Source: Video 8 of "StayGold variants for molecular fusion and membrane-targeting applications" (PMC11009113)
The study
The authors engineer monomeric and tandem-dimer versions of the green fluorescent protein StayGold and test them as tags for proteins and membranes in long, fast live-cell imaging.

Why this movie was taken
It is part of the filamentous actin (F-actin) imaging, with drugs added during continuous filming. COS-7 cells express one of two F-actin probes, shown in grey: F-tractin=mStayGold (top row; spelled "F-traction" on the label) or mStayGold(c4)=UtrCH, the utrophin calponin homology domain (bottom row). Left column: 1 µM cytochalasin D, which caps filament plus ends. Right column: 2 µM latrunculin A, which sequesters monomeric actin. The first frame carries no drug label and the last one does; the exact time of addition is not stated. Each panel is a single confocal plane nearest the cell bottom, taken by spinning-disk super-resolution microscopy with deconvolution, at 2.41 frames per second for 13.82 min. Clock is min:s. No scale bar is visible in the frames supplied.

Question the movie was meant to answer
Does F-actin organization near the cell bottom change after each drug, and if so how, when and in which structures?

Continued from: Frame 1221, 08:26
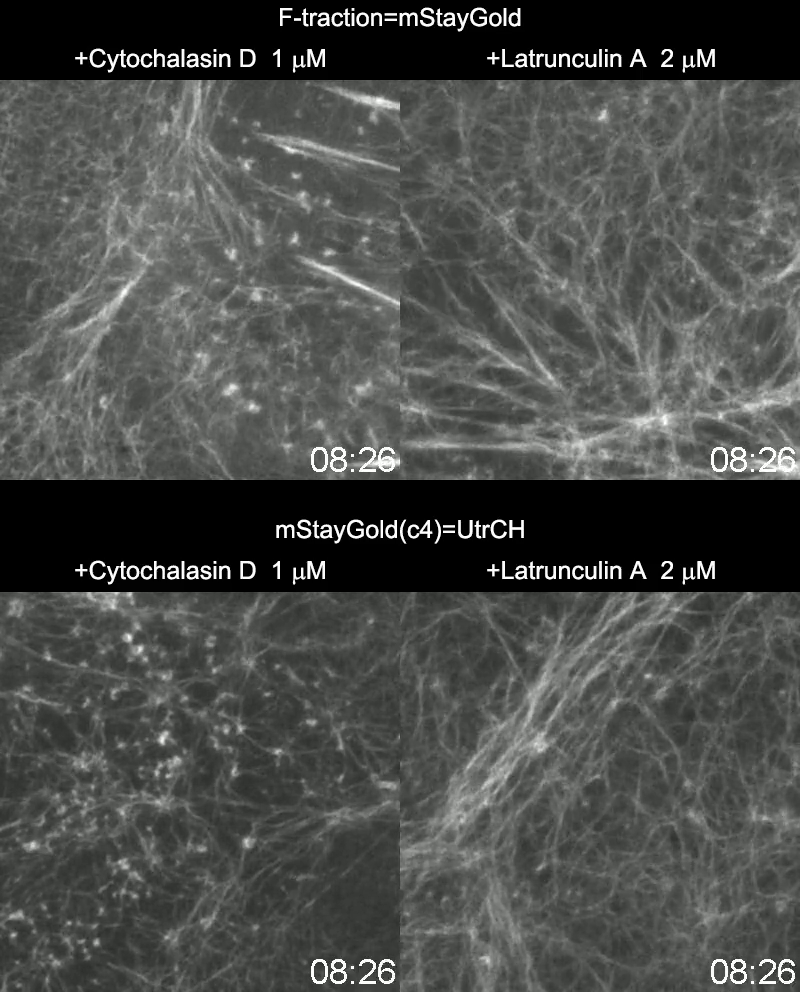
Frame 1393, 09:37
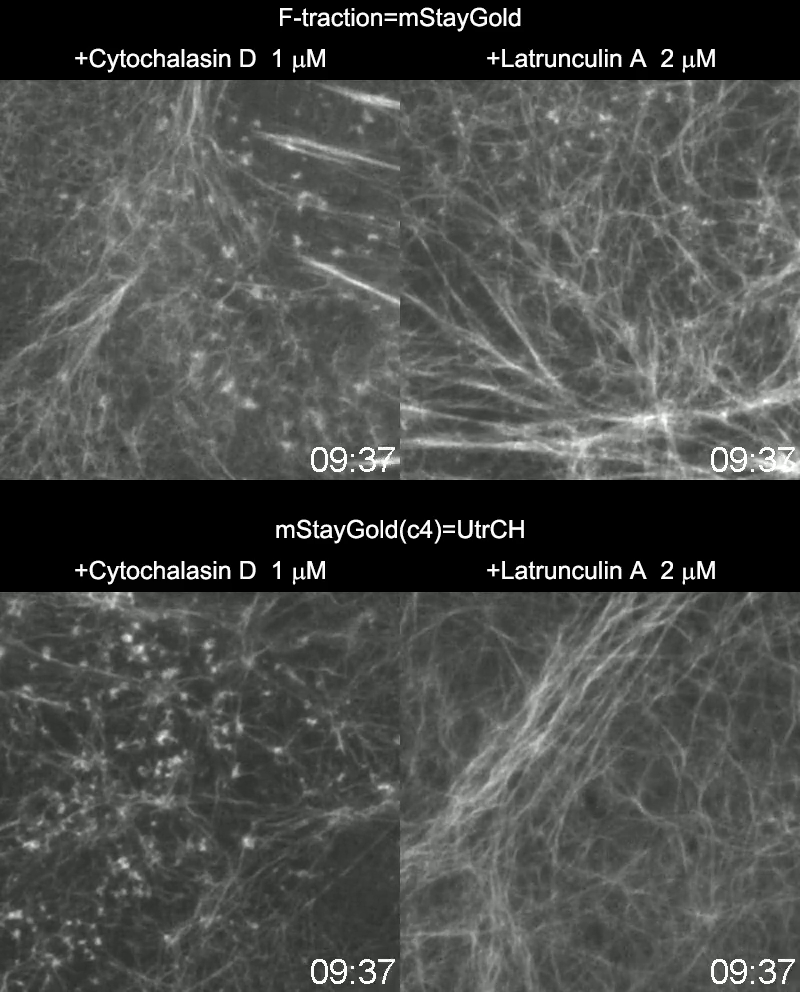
The actin now differs between the drugs in how much it still turns over, and the latrunculin-treated UtrCH cell is releasing actin-bound probe. In the cytochalasin-treated UtrCH cell, clumps and many filaments between them can be matched across 71 s: the network keeps about 0.86 of its pattern (as a correlation), against 0.58 over the same time before drug. Capping has probably slowed exchange at plus ends, leaving a sparse, nearly stalled network. The F-tractin cell's stress fibres and foci beside them also hold, though fine strands below the fan still rearrange.

Under latrunculin, both meshes rearrange about as fast as before drug. In the F-tractin cell, foci gather above the fan by 09:00 and largely disperse by 09:25, while others appear higher in the mesh by 09:37, so sequestration is probably incomplete. In the UtrCH cell, nearly all mesh foci disappear by about 09:25 and the bright spot within the cable fades, leaving longer strands. From about 08:50, haze between the strands rises across the whole field, while it does not in the other cells. This probably reports UtrCH set free as filaments depolymerise, although cell thickening or focus could contribute. The splayed cable survives.

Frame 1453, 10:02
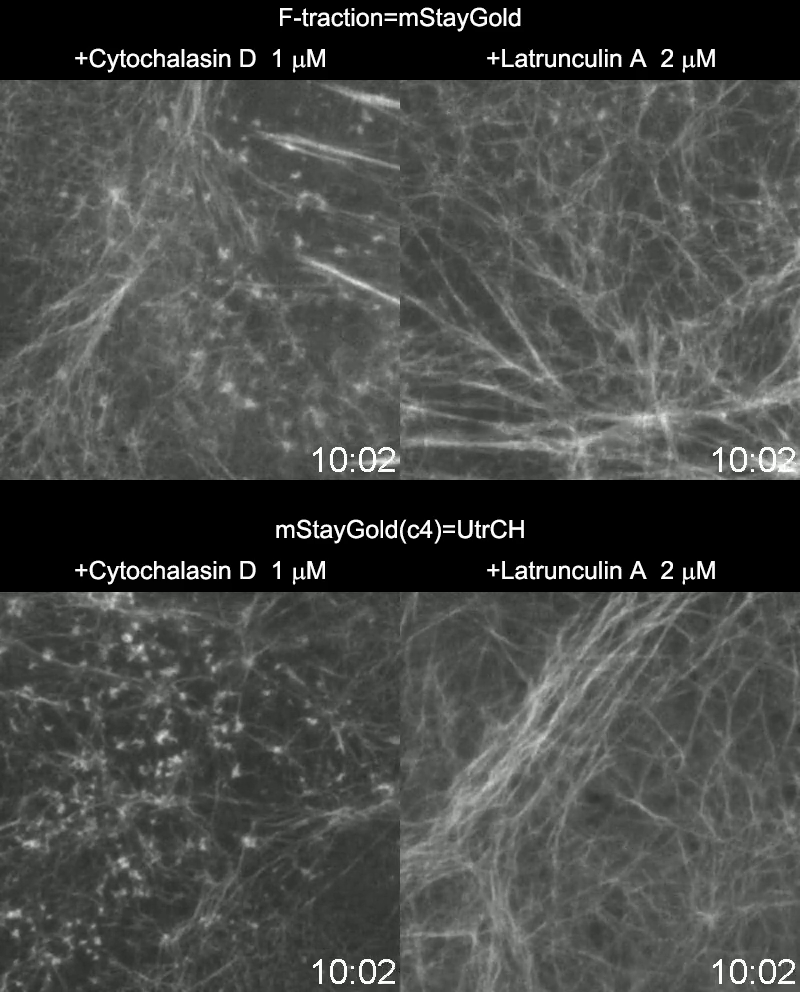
Cytochalasin leaves most of the actin nearly static over these 25 seconds, while the latrunculin-treated networks keep rearranging. In the cytochalasin-treated UtrCH cell, clumps and intervening filaments match almost one-to-one. The F-tractin cell's stress fibres hold too, but a star-shaped focus forms beside the fan from about 09:45 and stands out by 10:02. Local nucleation, or myosin and crosslinkers gathering existing filaments, could produce it, so the slowdown I noted earlier does not extend to all of this cell's actin.

In the latrunculin-treated F-tractin cell, foci in the upper mesh survive to about 09:57 and are fainter by 10:02. Whole-field dimming exaggerates this, so their loss is not yet secure. Around them, fine strands shift while the fan keeps its basal node. In the UtrCH cell, the haze between strands keeps rising, as expected if more probe is leaving depolymerising filaments. Against it, a straight strand and a radiating node below the cable become better defined, probably by bundling of remaining filaments rather than net assembly. The splayed cable persists.

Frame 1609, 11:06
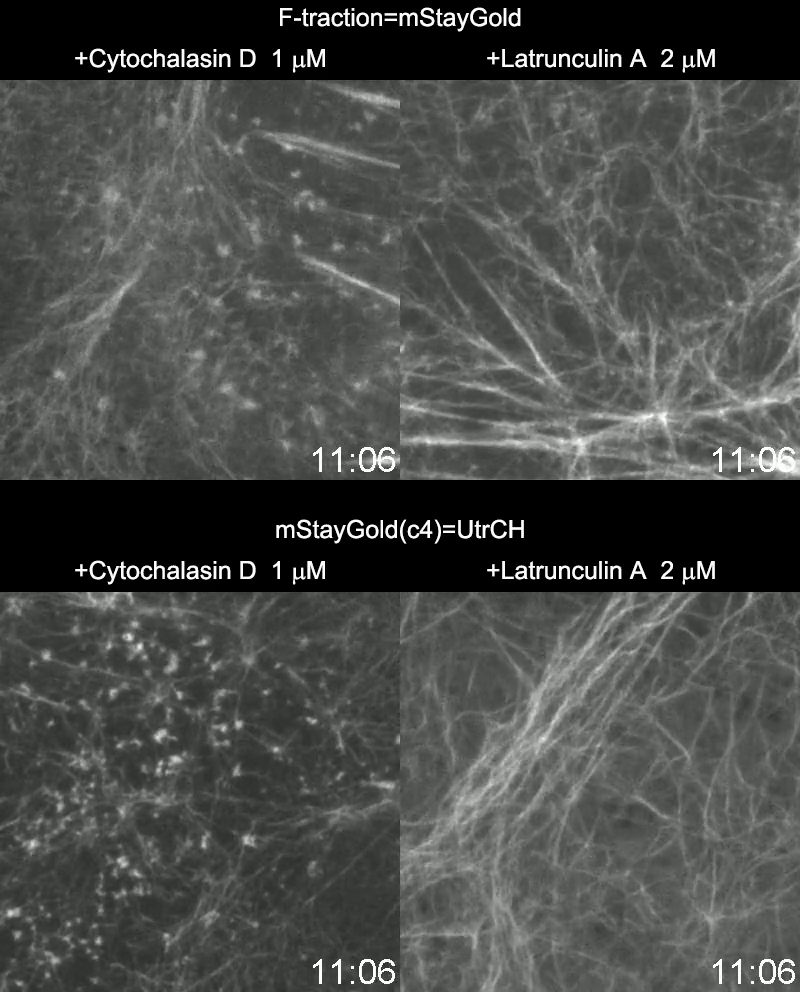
Latrunculin is now leaving the F-tractin cell with a skeleton of bundles, as the fine filaments between them are lost faster than scarce monomer can replace them. Gaps in its mesh widen from about 10:33, while the fan's surviving strands and basal node stand out more sharply: for the first time the mesh falls clearly below its pre-drug contrast relative to the bundles. Since the bundles brighten as the mesh opens, whole-field dimming cannot explain the gaps; myosin or crosslinkers may be gathering some filaments into bundles. Most of the upper-mesh foci are gone by 11:06, making that loss more secure. The UtrCH cell keeps its splayed cable and radiating node among sparser mesh strands, while its haze continues to rise, so probe is probably still being freed as polymer disappears.

Under cytochalasin, the UtrCH cell's clumps still match almost one-to-one. In the F-tractin cell, the star-shaped focus stays bright to about 10:47, then loses its arms and by 11:00 is about a quarter weaker relative to its neighbours. Not every clump is therefore a fixed aggregate, although the field also softens by 11:06, which exaggerates the change. The stress fibres remain in place, still apparently anchored.

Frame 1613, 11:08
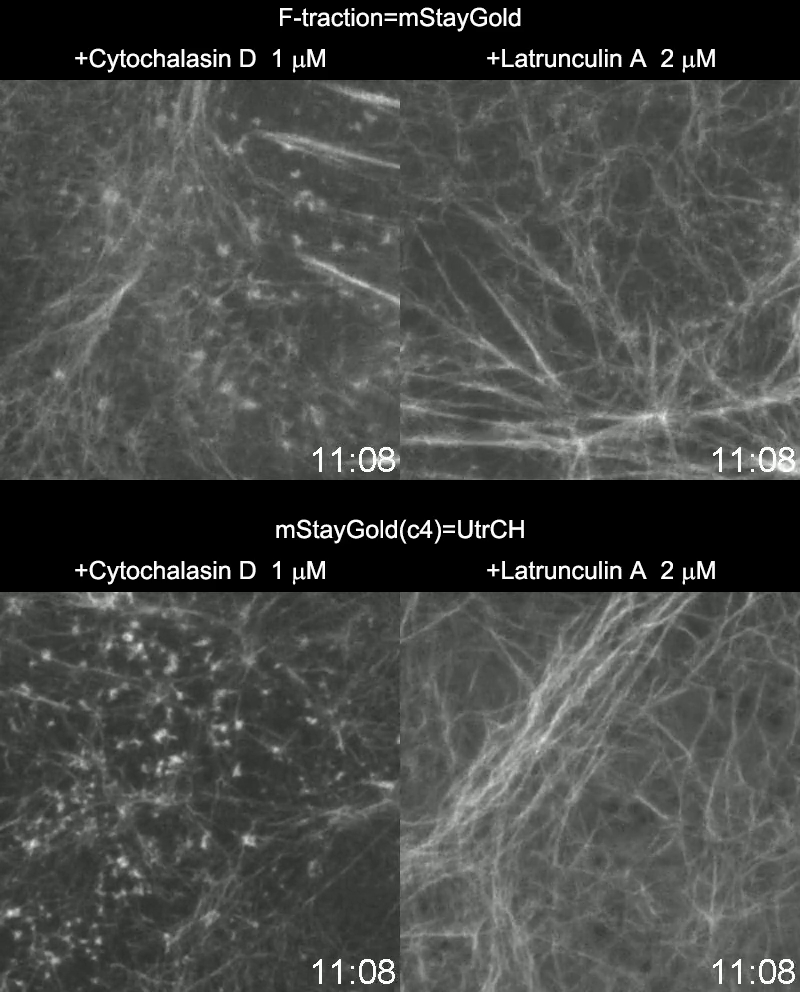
The actin architecture does not visibly change in any of the four cells over these two seconds, so latrunculin is still opening the mesh through gradual loss, with no sudden detachment or collapse. In the latrunculin-treated F-tractin cell, the gap edges, thin connecting strands and fan bundles match almost one-to-one, and the bundles still meet at the same basal node without recoiling. Their attachments therefore probably still hold. Bundles and mesh dim together, which fits focus or brightness flicker better than depolymerisation, since bundles brightened while the mesh opened over the preceding half-minute.

The latrunculin-treated UtrCH cell keeps its splayed cable and radiating node. Small round dark areas in the haze between strands stand out slightly more, perhaps organelles excluding unbound probe, though a slight focus shift could reveal them. The cytochalasin-treated cells keep their clumps and stress fibres in place, as expected for slowly exchanging structures.

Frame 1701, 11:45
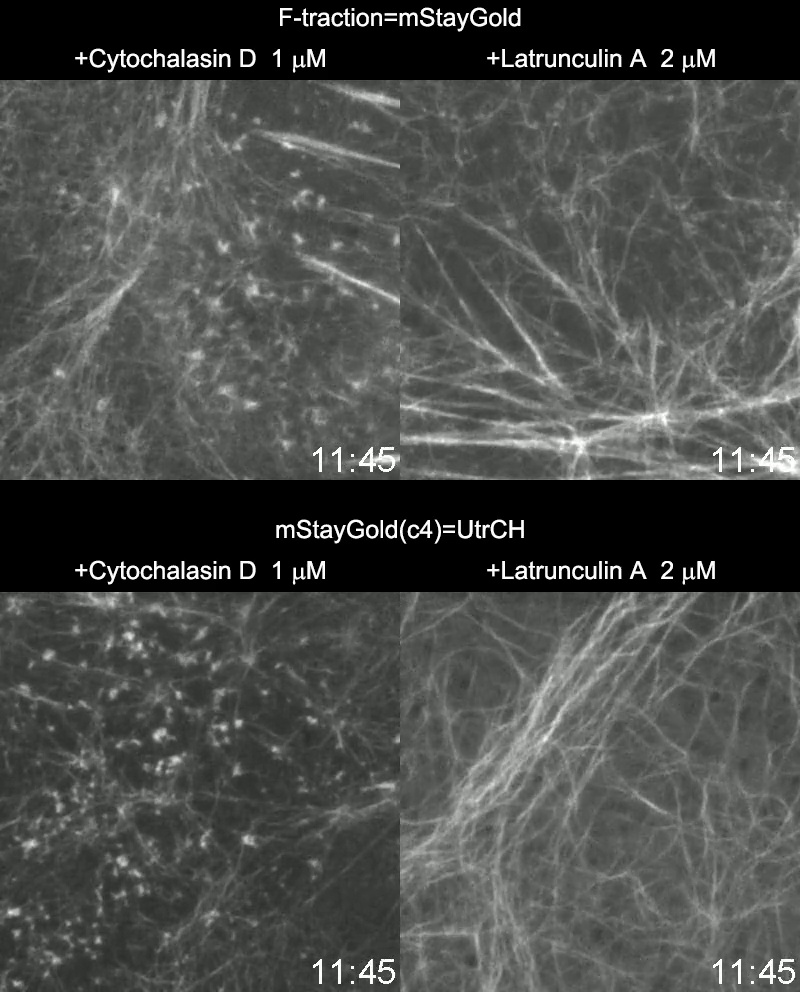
Latrunculin keeps clearing the fine mesh of the F-tractin cell, and the loss is now selective by place. The arch of strands above the fan loses its right flank by about 11:26, so neighbouring gaps merge. The fan's bundles and basal nodes grow more distinct over the same period, and a strand above the cleared region gathers into a small node by 11:33. Filaments are probably being lost without replacement while myosin or crosslinkers draw some survivors together; a small focus change could add to the brightening but would not remove just one flank. In the UtrCH cell, the splayed cable and radiating node persist, and a short mesh strand brightens. Haze between the strands still rises. Some of the round dark areas within it fade while others remain, as expected if organelles move through a cytosol that now holds more free probe.

Under cytochalasin, the UtrCH clumps remain nearly static. In the F-tractin cell, the diffuse patch beside the fan regains a bright core with short arms from about 11:20, so some of its actin can still regroup, by gathering or local nucleation. The stress fibres hold.

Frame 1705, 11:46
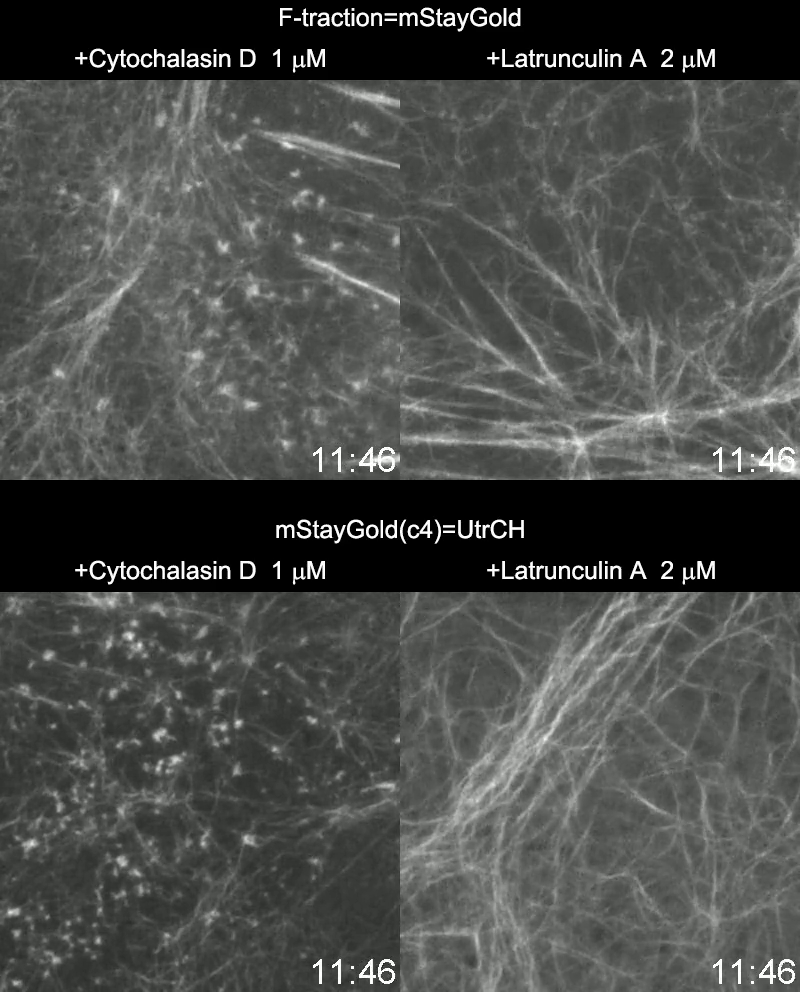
The actin does not visibly reorganise in any of the four cells over this second, so latrunculin's clearing of the F-tractin mesh remains a gradual loss spread over tens of seconds. In that cell, the merged gap above the fan stays open, the small node beyond it keeps its radiating strands, and the bundles still run straight into the same two basal nodes. The newly cleared region is therefore not a single-frame lapse in signal, and the surviving bundles are probably still anchored and under tension, since none recoils or buckles. Fine strands and thick bundles soften together, which fits focus or brightness flicker; depolymerisation should thin the mesh first.

The latrunculin-treated UtrCH cell keeps its splayed cable, short bright strand and radiating node. Under cytochalasin, clumps and stress fibres hold their places, but one second is too short to distinguish stalled turnover from normal exchange, because even undrugged mesh matched over that time.

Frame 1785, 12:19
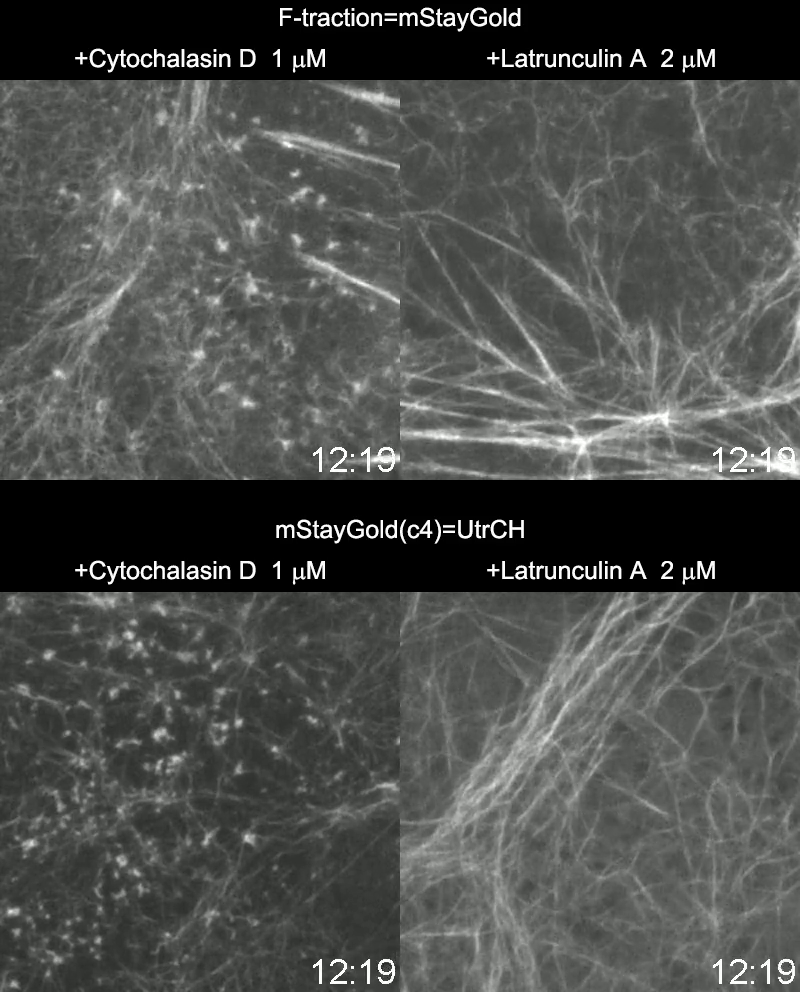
Latrunculin continues to strip fine filaments from the F-tractin cell, leaving a sparser, bundle-dominated network. The gap above the fan widens and its thin crossing strands dwindle, while the fan's bundles and both basal nodes sharpen, most clearly from about 12:03. One strand on the fan's flank becomes a smoother, more continuous arc, probably as crosslinkers or myosin gather and tension survivors. Better focus may add to the sharpening, but would not selectively empty the mesh.

The latrunculin-treated UtrCH cell loses more quietly: a curved mesh strand below the cable fades, the short bright strand thins and straightens, and the radiating node weakens, yet the splayed cable holds. Dark areas beside the cable are distinct again from about 11:58, so their earlier fading was not lasting; moving organelles or focus shifts could explain this.

Under cytochalasin, UtrCH clumps and F-tractin stress fibres stay matched across 33 s, consistent with slow exchange, although some foci beside the F-tractin fan still vary in brightness.

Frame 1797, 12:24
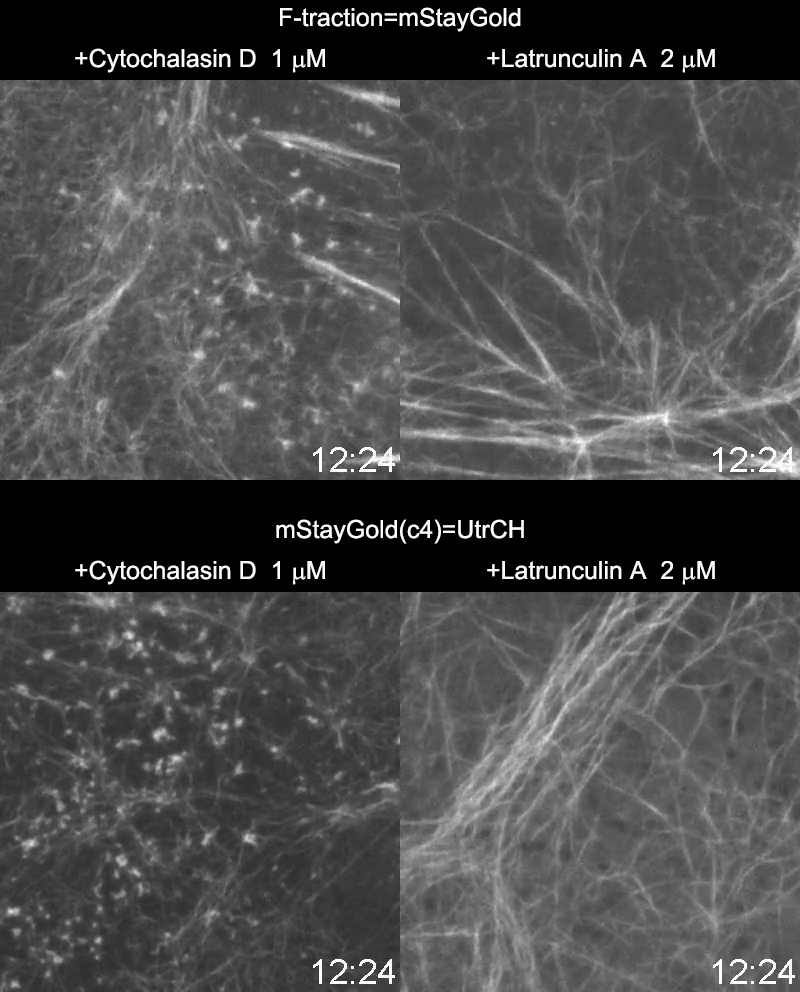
The actin hardly reorganises in any of the four cells over these five seconds, so both drug responses continue as slow change. In the cytochalasin-treated F-tractin cell, the fan, foci and stress fibres all soften together at 12:21 and mostly return in the same places by 12:23. Filaments could hardly disassemble and rebuild the same pattern in two seconds, so this is a brief focus or brightness lapse. The star-shaped focus beside the fan is the exception: it stays about a fifth weaker than before relative to its recovered neighbours, so it may be loosening again, or may sit at a slightly different height.

The UtrCH clumps keep their positions, as expected of aggregates held by membrane or remaining filaments. Under latrunculin, the F-tractin gap stays open and the bundles still meet at both basal nodes without recoiling, although they look fainter at 12:24 along with the mesh. In the UtrCH cell, the splayed cable and radiating node persist; the short strand below the cable is fainter, but its loss is not yet secure.

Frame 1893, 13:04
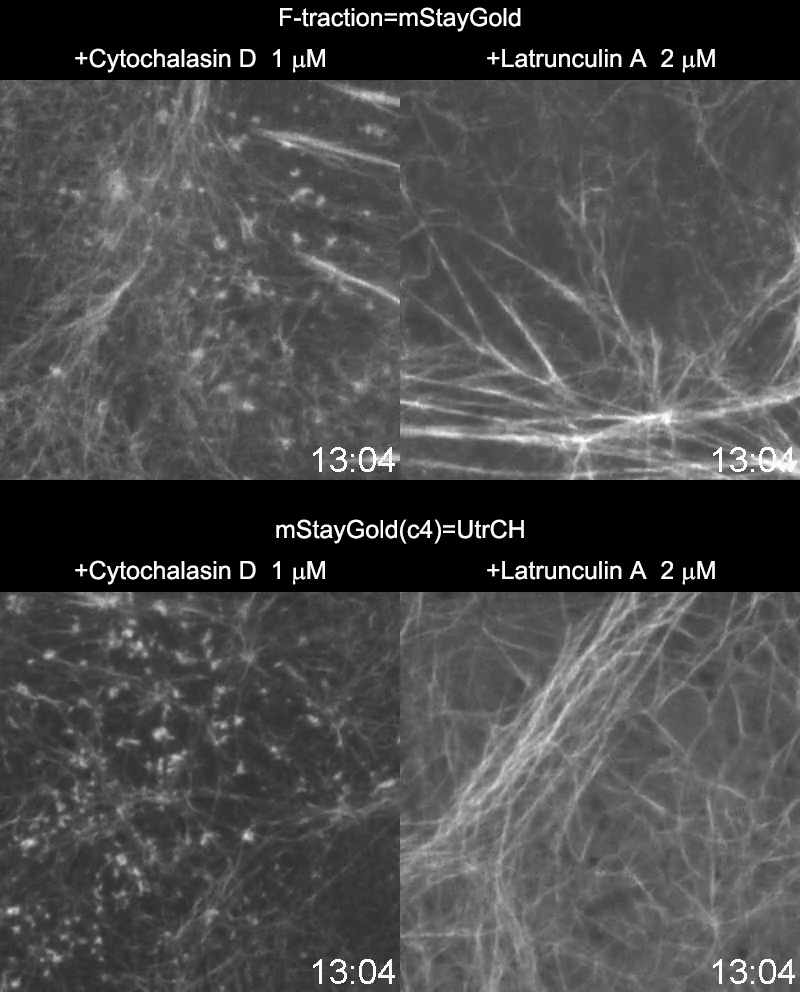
Latrunculin has now thinned the F-tractin cell's mesh enough that individual connections are giving way. The arc on the fan's flank keeps its inner part, but by 12:58-13:04 its outer end no longer clearly meets the neighbouring bundle, and a wavy strand lies near the lost junction. A tensioned filament bundle may have been severed there and gone slack, although the break itself is not resolved. More fine strands fade above the fan while a few short pieces stand out, and the fan's bundles still run straight into both basal nodes, so their anchorage probably holds.

In the UtrCH cell, the cable persists with its strands well separated, and a curved mesh loop beside it loses its outline. The short strand below the cable remains, so its suspected loss is not confirmed.

Under cytochalasin, UtrCH clumps and F-tractin stress fibres stay in place. The focus beside the fan spreads into a diffuse patch by 12:59, while neighbouring foci are still sharp, so its actin is probably loosening; the softening of the whole field by 13:04 only adds to this.

